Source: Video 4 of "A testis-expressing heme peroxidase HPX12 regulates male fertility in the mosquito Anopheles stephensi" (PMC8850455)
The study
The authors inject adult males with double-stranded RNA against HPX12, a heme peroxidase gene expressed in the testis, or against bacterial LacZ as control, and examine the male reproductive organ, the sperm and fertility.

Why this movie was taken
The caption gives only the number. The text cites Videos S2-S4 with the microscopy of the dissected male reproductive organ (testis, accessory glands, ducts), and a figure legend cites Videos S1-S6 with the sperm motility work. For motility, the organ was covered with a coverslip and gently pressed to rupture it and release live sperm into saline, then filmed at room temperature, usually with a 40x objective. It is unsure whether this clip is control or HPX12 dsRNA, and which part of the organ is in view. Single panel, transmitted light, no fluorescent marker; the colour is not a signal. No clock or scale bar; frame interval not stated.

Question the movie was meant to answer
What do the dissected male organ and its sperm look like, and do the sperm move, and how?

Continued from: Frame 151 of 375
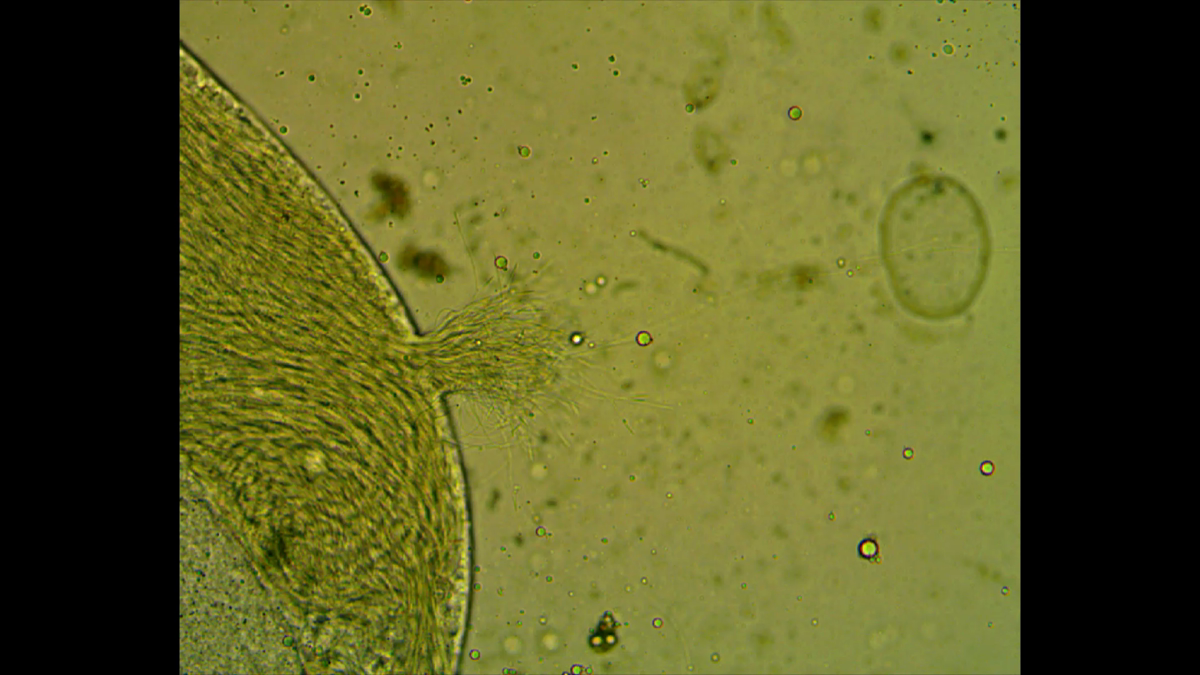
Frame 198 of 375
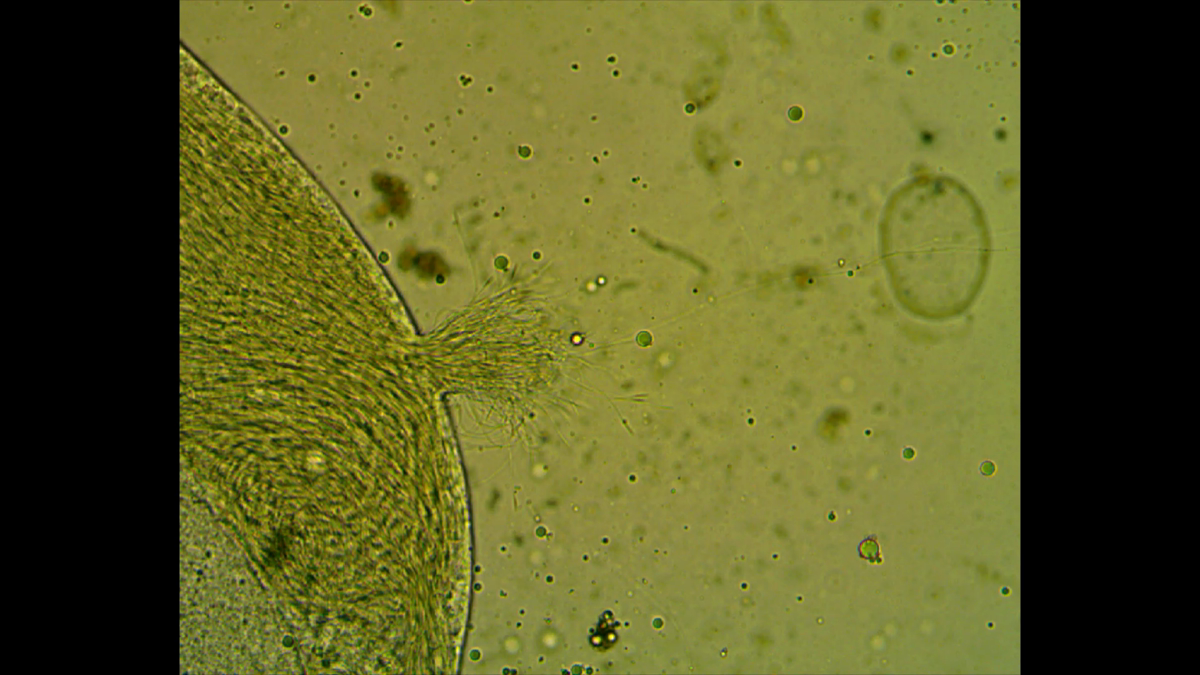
The sperm still show no outflow or swimming. The plane shifts once more early on and then holds, so the later part is a fair test of movement at one depth, probably a second or more at ordinary video rates. Over that stretch the loops beneath the tuft and the splayed filaments keep their courses, and the packed bundles and pale spot stay fixed. Sustained, large-amplitude beating is therefore unlikely even in loosely held flagella, though very small or very fast twitching could be lost in fine flicker.

The paired dark tips beyond the tuft return in the same place and direction, so they are lasting structures seen best at this depth. Each is a short, thick, straight rod at the end of a much thinner filament, which fits needle-like sperm heads, though flagellar ends are not excluded. The far-reaching thread also returns and seems to separate into two fine strands at its distant end, which favours several joined sperm or drawn-out secretion over one exceptionally long flagellum. Normal quiescence, damage and impaired motility remain unresolved.

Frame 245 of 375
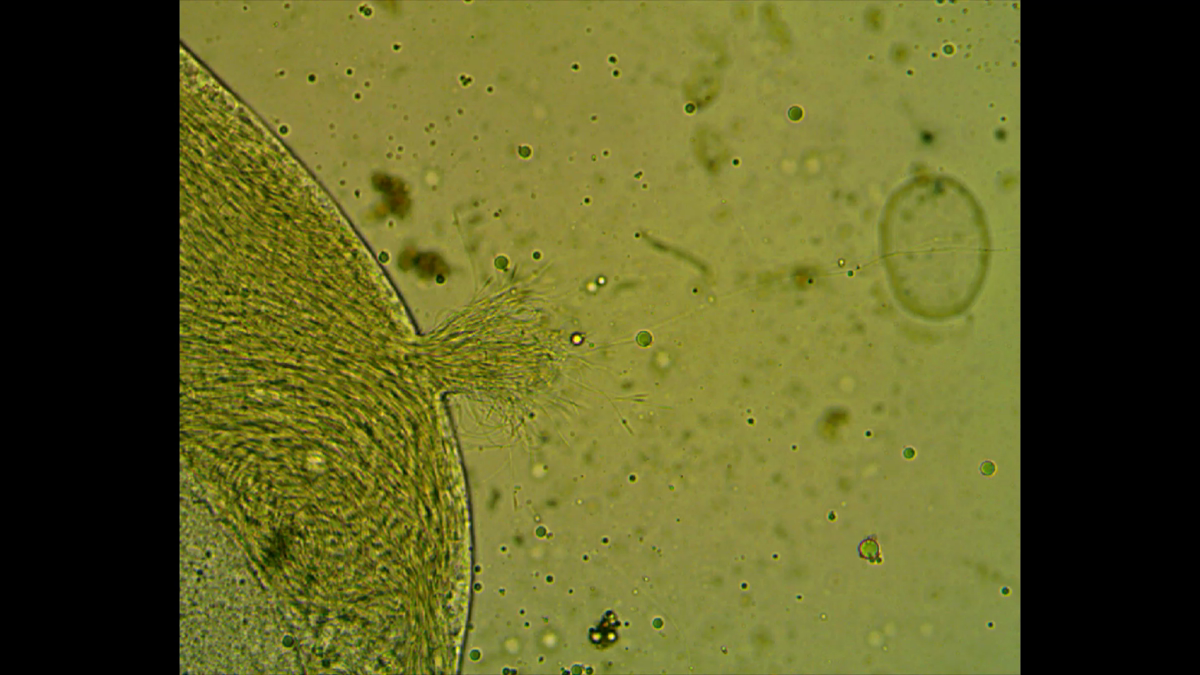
The sperm remain motionless through the whole interval, and because neither depth nor position visibly changes, this is the cleanest test of beating so far. The paired tips beyond the tuft, and the neighbouring filament that ends in a similar dark, thick tip, keep their spacing and angle throughout. A flagellum beating behind them, even one trapped at its far end, would be expected to swing them. The loops beneath the tuft, the breach and the packed swirl are also unchanged. In another clip from this study, of unknown treatment, loosened flagella visibly change their curves over a similar number of frames, so movement of that kind would have been seen here.

The smallest saline droplets, meanwhile, wander by small amounts, mostly in differing directions, while most larger ones stay put. This fits Brownian motion with at most a weak drift, so the fluid is mobile but the sperm are neither visibly stirring it nor being carried by outflow. Even slender single flagella do not wobble with it, so they may be stuck to the glass, stiff or held taut. Quiescence, damage and impaired motility remain open.

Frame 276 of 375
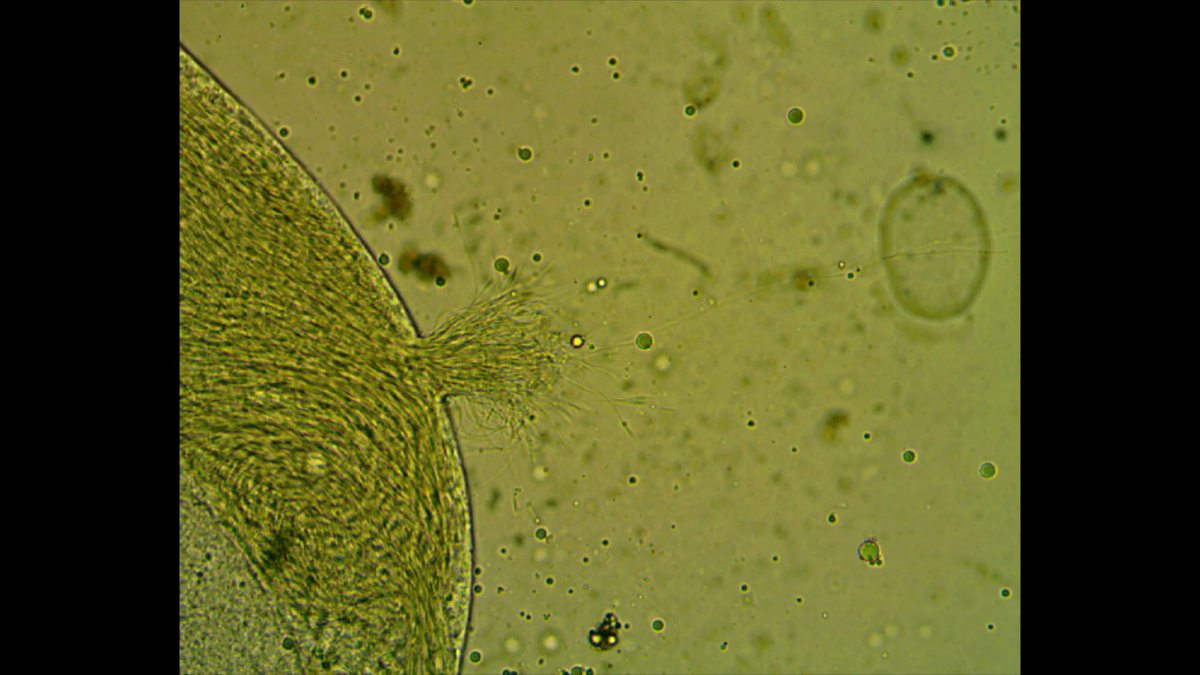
The sperm remain quiescent or immobile and the plug still holds: the breach, the tuft's reach, the swirl and its pale spot are unchanged relative to one another. Sheath, tuft and droplets share a very small drift while the oval ring stays put, so the preparation moved slightly and no sperm advanced. The packed bundles carry no travelling wave, and the loops beneath the tuft keep their courses.

A slight change of focal plane probably explains the small differences at the fringe. The faint streak just beyond the paired tips is a separate short rod, in line with them but not joined to either, and it was there before. It resembles the tips in size, so it is probably another structure of the same kind, and the sperm-head reading is neither strengthened nor lost. The two strands at the far end of the long thread are clearer, supporting joined sperm or drawn-out secretion over a single flagellum.

This persistence makes brief pauses between bouts of strong beating less likely, but not sperm awaiting activation, damage or impaired motility, and it does not identify the treatment.

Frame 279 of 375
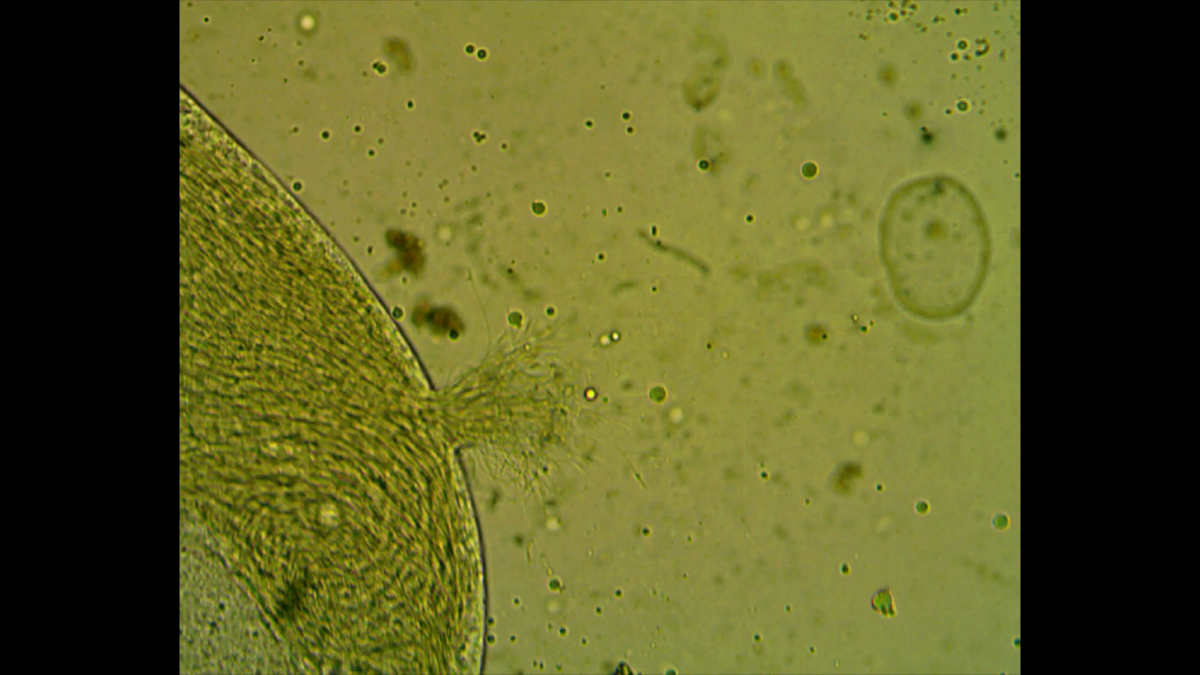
The sperm remain stalled at the breach: the operator shifts the preparation and changes focal depth slightly, and neither produces outflow or swimming. The breach, the tuft, the swirl's pale spot and the saline droplets all move together by the same amount, while the oval ring and the thick filament stay fixed as dirt in the optics should. The droplet at the tuft's tip keeps its distance from the opening. One more displacement has freed no visible sperm, which fits flagella entangled and anchored in the mass behind.

The loss of the far-reaching thread and the paired tips, with softer detail in the tuft, reflects the new focal plane rather than sperm leaving. The single filament above the tuft is now clearer and keeps its gentle bend as it moves with the specimen, with no wave seen, though the interval is brief. The newly exposed saline contains droplets but no recognisable sperm. Quiescence and impairment remain unresolved.

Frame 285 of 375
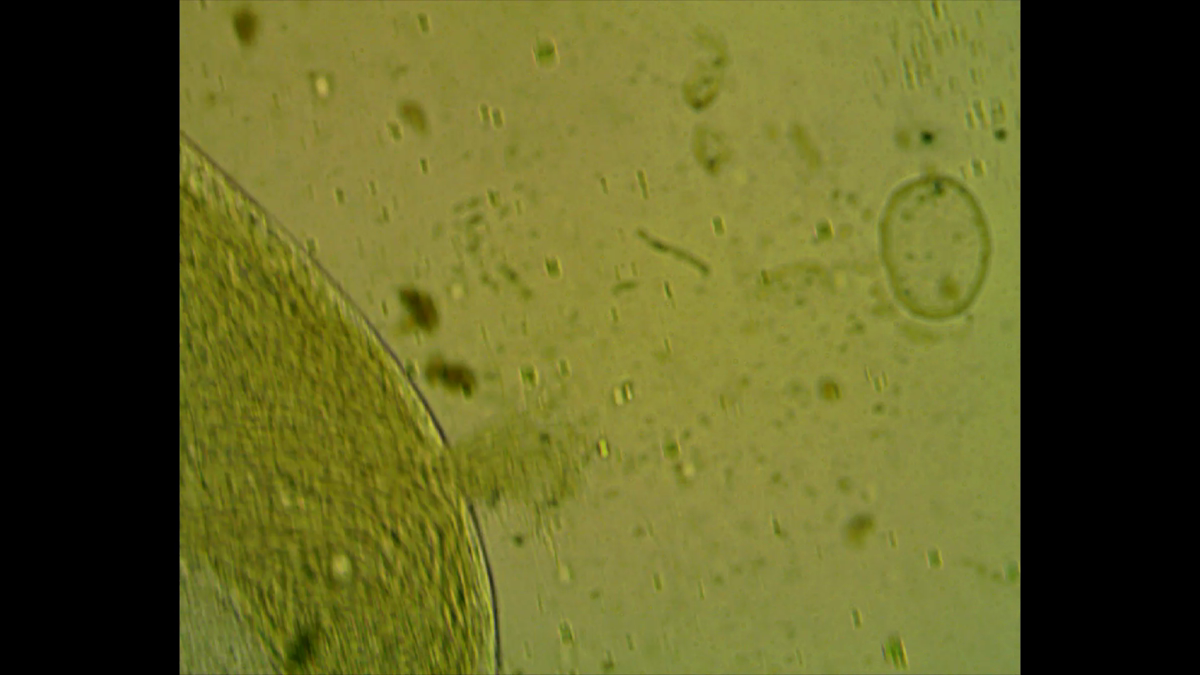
The sperm still show no outflow or swimming. The preparation first holds nearly still while a slight refocus sharpens the tuft, and in that window the splayed flagella and the single gently bent filament above them keep their courses, with no wave along them. The operator then moves the specimen quickly. Breach, tuft, pale spot in the swirl, dark clumps beside the sheath and the droplet at the tuft's tip all shift by about the same amount, while the oval ring stays put, so the sperm were carried along and did not advance.

The tuft keeps its reach and no detached sperm trail from it, which again fits anchored flagella plugging the opening. The lost filament detail and streaked droplets in the latest frame are motion blur, so fine beating cannot be judged there. Nothing new separates quiescent sperm from damaged or impaired ones, or control from HPX12 silencing.

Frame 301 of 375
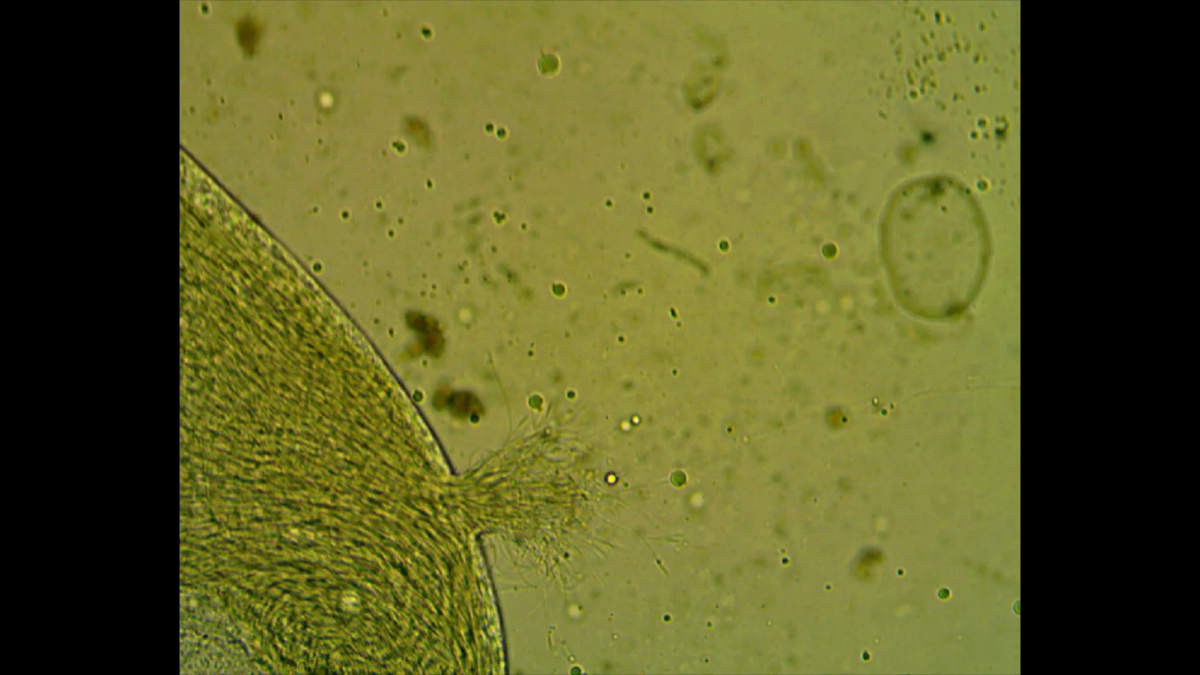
The sperm still neither beat visibly nor leave the breach, although they have just been through one of the quickest shifts of the preparation so far. Once it slows, the tuft has the same reach and splay, the droplet at its tip keeps its distance from the opening, and the bundles still converge on the gap and curve round the pale spot. The later small drift carries sheath, clumps, tuft and droplets together while the oval ring stays put, so no sperm is moving itself. That quick shift left no visible trail of sperm in the saline, which fits flagella held by their neighbours inside the sheath.

The far-reaching thread and the short dark tips beyond the tuft are visible again, supporting the view that they had been lost to focus rather than released. The single filament above the tuft keeps its gentle bend with no wave passing along it, so mechanical disturbance has not visibly triggered beating. Sperm awaiting a chemical activator could behave this way, but so could damaged or impaired ones.

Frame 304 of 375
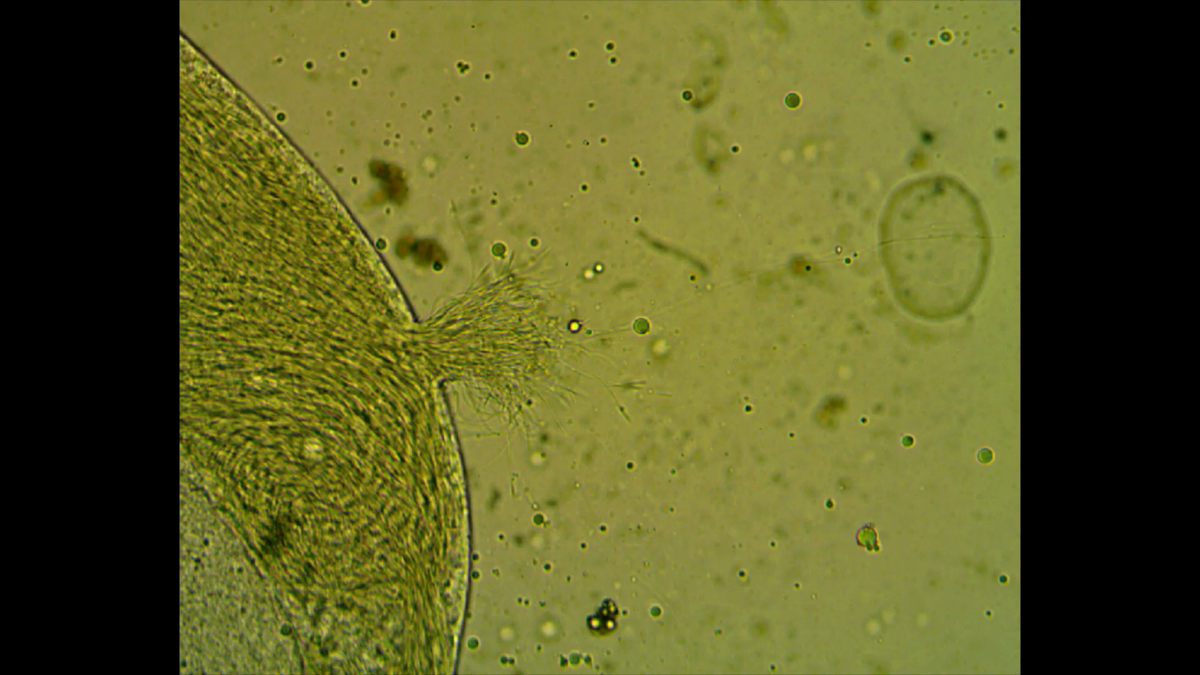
The sperm stay held at the breach through another quick shift of the preparation. Once it slows, the tuft has the same reach and splay, the droplet at its tip keeps its distance from the opening, and the bundles curve round the pale spot as before. No sperm has been shed into the saline, so the entangled plug resists this handling too, and the lost filament detail midway was motion blur.

The move brings more of the organ into view. The smooth line between the sperm and the pale granular zone continues, supporting separate compartments. Beyond the swirl, alignment gives way to a paler, mottled patch beside the wall, where sperm may be seen end-on, be less ordered or lie under other tissue.

The far-reaching thread can now be followed farther, still thin and gently curved, with no sign of propulsion. Quiescence and impairment remain unresolved.

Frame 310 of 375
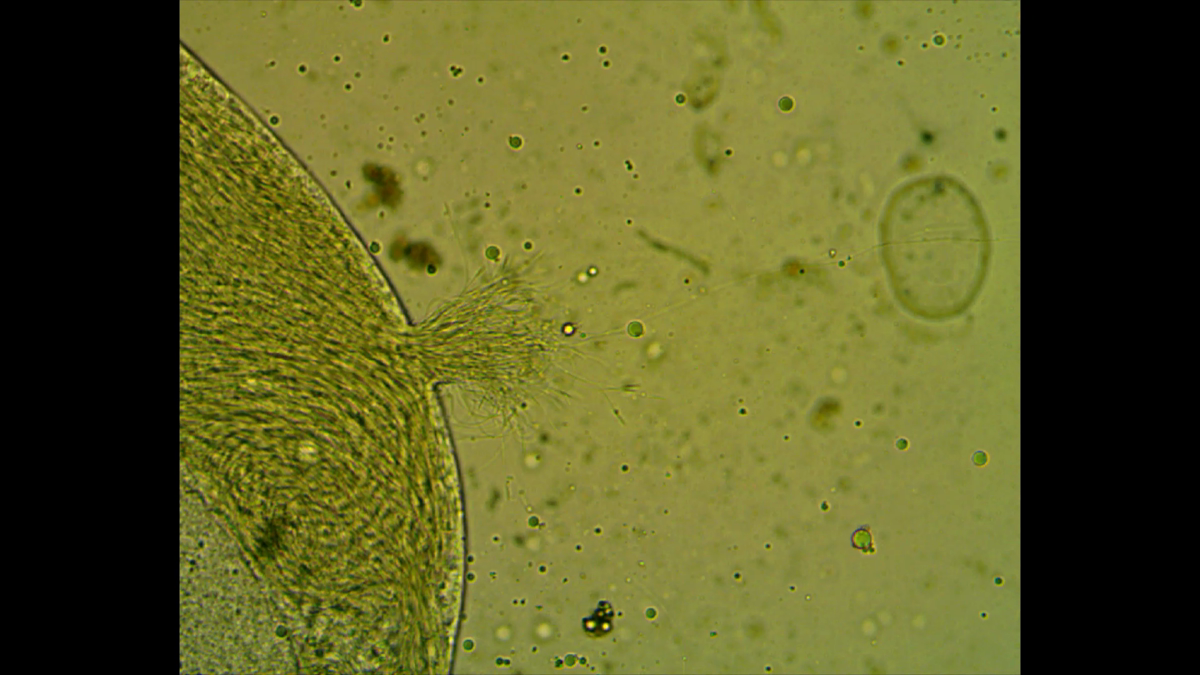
The sperm stay packed and stalled at the breach, with no outflow or swimming. The sheath, tuft, dark clumps and saline droplets share only a small late drift while the oval ring stays put, so the preparation moved and no sperm propelled itself. During the nearly still part just before, the bundles converging on the gap carry no travelling wave and the loops beneath the tuft keep their courses, although this interval is too brief to exclude weak or slow bending.

A slight change of focal depth makes the far-reaching thread easier to follow from the tip of the tuft out past the droplets. This supports its being continuous with the extruded sperm material, either joined flagella or secretion drawn out with them. It stays extended and gently curved, which probably means it is held at the tuft and perhaps elsewhere along its length. Quiescence and impairment remain unresolved.

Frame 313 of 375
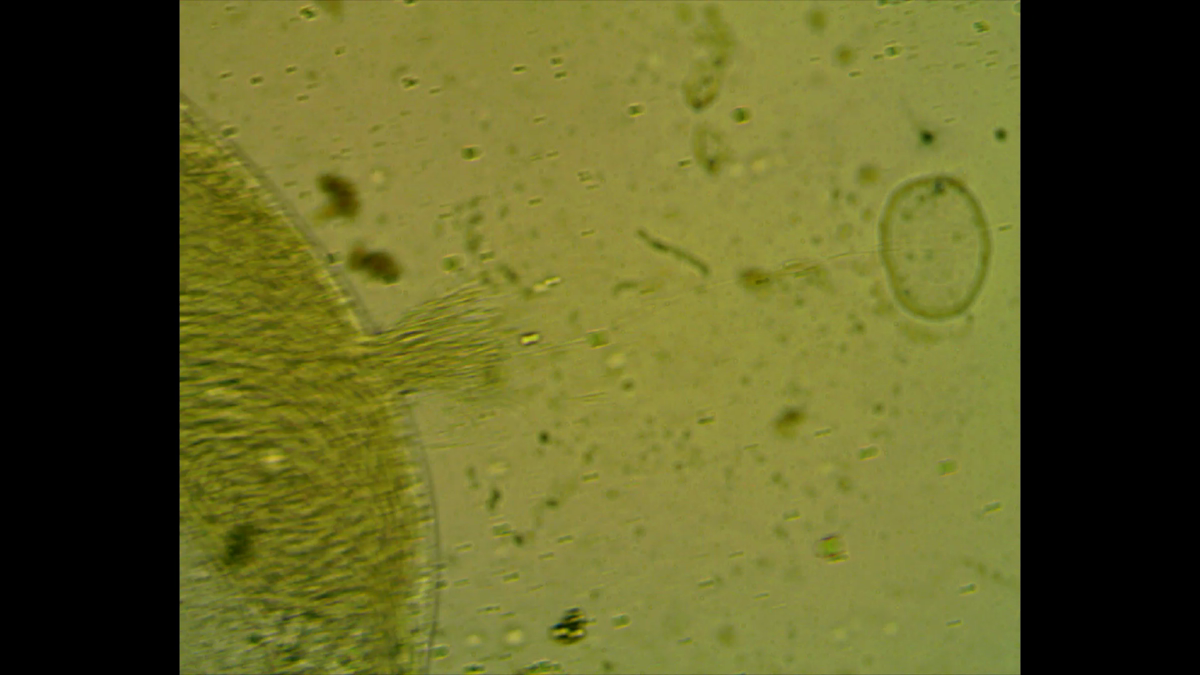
The sperm are carried with the organ as the operator moves the preparation again, and none is seen to swim or spill out. Breach, tuft and the droplets at its tip shift together while the oval ring stays put, and the tuft keeps its reach, so the packed flagella still hold the plug.

The tuft's flagella look straighter and more parallel, and the loops beneath it have almost vanished, but this is motion blur, which preserves filaments lying along the direction of movement and smears those crossing it. The far-reaching thread lies nearly along that direction and remains traceable from the tuft, still without a wave. Structures higher in the view appear displaced slightly more than lower ones, in droplets and organ alike, which is probably line-by-line camera readout and not the sheath bending.

Fine beating cannot be judged during this movement, so quiescence, damage and impaired motility remain unresolved.

